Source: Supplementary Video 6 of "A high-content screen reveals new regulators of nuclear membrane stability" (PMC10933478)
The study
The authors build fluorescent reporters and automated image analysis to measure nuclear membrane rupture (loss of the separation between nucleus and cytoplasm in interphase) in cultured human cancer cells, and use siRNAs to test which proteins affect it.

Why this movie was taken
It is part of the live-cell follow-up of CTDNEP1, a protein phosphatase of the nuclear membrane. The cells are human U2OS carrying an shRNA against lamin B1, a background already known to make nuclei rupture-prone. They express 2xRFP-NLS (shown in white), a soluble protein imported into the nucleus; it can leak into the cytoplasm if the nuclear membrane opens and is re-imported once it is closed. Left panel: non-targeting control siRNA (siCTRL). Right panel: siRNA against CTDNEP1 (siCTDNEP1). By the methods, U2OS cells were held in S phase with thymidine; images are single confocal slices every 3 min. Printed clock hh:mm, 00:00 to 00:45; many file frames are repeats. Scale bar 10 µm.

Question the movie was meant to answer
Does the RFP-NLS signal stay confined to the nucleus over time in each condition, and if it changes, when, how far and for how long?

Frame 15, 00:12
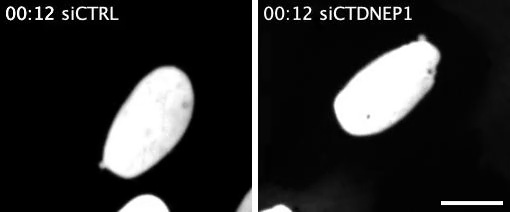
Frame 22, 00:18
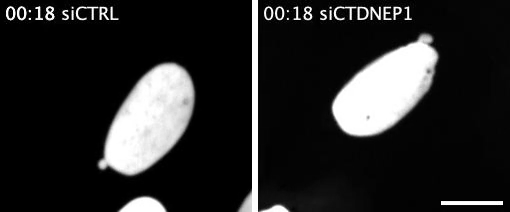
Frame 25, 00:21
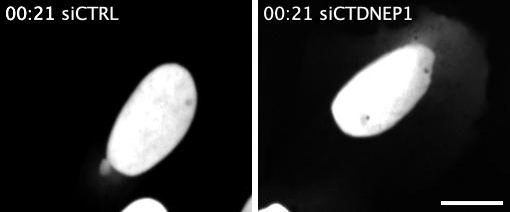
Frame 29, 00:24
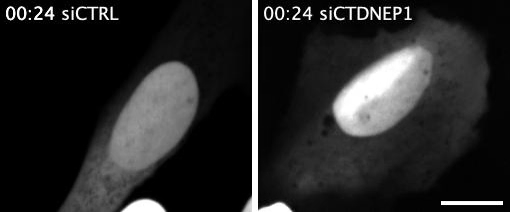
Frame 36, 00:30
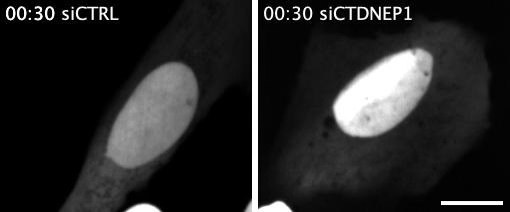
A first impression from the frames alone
The bleb dims and spreads one interval before the nuclear body empties. Seen: at 00:18 the bleb is round and bright on a narrow neck. At 00:21 it is wider and clearly dimmer, with a faint haze around it, while the nuclear body shows no measurable loss. By 00:24 the body has lost at least 45%. Inference: either sampling caught the first moments of one rupture, or there were two steps, in which the bleb membrane tore and the neck then widened or failed. In the second case the neck would briefly throttle the leak. The background treats rupture as one event.

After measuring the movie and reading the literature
Snapshot catches a nuclear bleb just bursting
In one cell, one frame appears to have caught a small bulge on the nucleus within seconds of bursting, when the bulge had dimmed and leaked a small cloud but the large nucleus behind it had hardly begun to empty.

The decisive test, imaging every few seconds with a membrane marker and unclipped reporter, cannot be run here. The claim rests on one control cell at one time point (1 of 2 cells in this movie; 0 of 3 other movies opened show the stage).

What is seen: the control nucleus carries a round, bright bleb at 00:18. At 00:21 the bleb is wider and dimmer (75 to 119 px, mean 164 to 104), with haze in cytoplasm that read zero before. The body as a whole is unchanged within scatter (ratio 1.019; other intervals 0.93-1.04), and by 00:24 its core has fallen at least 48% (247 to 129). The reader's observation is confirmed. Two qualifications: the bleb's summed signal did not fall, so flattening or blur may contribute to its dimming; and the body may be slightly depleted beside the neck, but clipping and a changed contour make that weak.

What is inferred: the opening was young. The haze drops to half between 1 and 2 µm and below a tenth by 5 µm, as a point leak would after about 0.1-2 s at 5-20 µm²/s, or several seconds if diffusion were much slower; a leak of a minute would have filled the cell. A small bleb beside a nucleus roughly a hundred times larger should dim first even with a constant neck and hole. Two steps are therefore unnecessary. But that model predicts near equilibrium at 3 min, whereas the nucleus was still brighter than nearby cytoplasm (131 against 83); clipping prevents a proper comparison. A Gaussian puff also fits the haze slightly better than a steady source. Neck widening between 00:21 and 00:24 is untested, and membrane tearing is not seen directly.

The siCTDNEP1 cell is already past this stage at 00:21: bleb signal smaller and dimmer, body rim lower everywhere, cytoplasm graded from 67 near the tip to 8 far away. It fits a later moment of a similar leak but does not repeat the finding. Movie S1 has a plume without a resolved bleb; S3 and S5 show neither, with saturated reporter.

The paper does not discuss the sequence in the parts read, but its Fig. 1d shows a bleb replaced by a local plume beside a saturated body. Rupture at blebs is well known. What remains new is one better-caught instant: real, but ordinary.

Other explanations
1) Two steps, bleb tear then neck widening or failure. For: bleb lies well below the body, so the neck may limit flow; the bleb is not distinct at 00:24. Against: the compact haze excludes a minutes-long throttled first stage for the diffusion values tried; nothing requires the second step. Not excluded in the unsampled 3 min. About 12%.
2) Focus or shape change of the bleb as the whole cause of the dimming. For: single slices; summed bleb signal is conserved while area grows, as flattening or blur would give. Against: new haze in black cytoplasm and unchanged interior show a real leak. About 4% as sole cause; quite possibly a contributor.
3) The dim object is only extruded plume. For: broader, summed signal not lost. Against: steep outer edge (about 15 to 100 over 5-6 px) and continuity with the neck. About 4%.
4) Bleaching, repeats, display scaling: rejected. The change falls at a true time point, neighbours stay bright and signal later recovers.

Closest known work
Nearest: PMC10933478 (source, opened). Fig. 1d already shows a bleb giving way to a local plume with a saturated body. Left as new: one cell where the bleb itself is still visible, dim, with measured haze and body.
PMC13761373 (opened, passages): NLS-GFP time-lapse; blebs mostly form before rupture, over 70% of ruptures within 25 min of bleb formation, repeated ruptures in one bleb. Differs: mouse fibroblasts; leak not resolved in the passages read.
PMC12669966 (opened, passages): 2-min imaging of blebs; reporter spills on rupture and returns in about 10 min; bleb/body ratios are of fixed markers.
PMC11445188 (opened, passages): laser rupture with NLS-RFP at adjustable rates down to seconds, aimed at repair proteins.
PMC5057282 and PMC4833568: recalled leads, not in the open collection.
No paper comparing bleb and body loss in the first seconds was found in openly licensed titles and abstracts; older closed papers were not checked.

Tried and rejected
Body-wide loss sought in registered unsaturated pixels: none beyond scatter.
Neck-base depletion as strong support: downgraded after the sector check (255 to 250).
Haze fitted three ways; Gaussian best. Forward simulation and slow-diffusion sensitivity widen the age range.
siCTDNEP1 cell re-segmented: bleb 91 px, mean 179 at 00:18; 38 px, mean 141 at 00:21; body rim already lower everywhere (254, 254, 253, 244, 253 to 237, 232, 230, 224, 246), cytoplasm graded 67 to 8. It does not show the body intact, so it does not repeat the finding.
S3: cytoplasm filled, no bleb; S5: bleb stays saturated; S1: plume at frame 175, fill at 179, no resolved bleb. The nucleus-side boxes for the right cell in a check were misplaced and are not used.

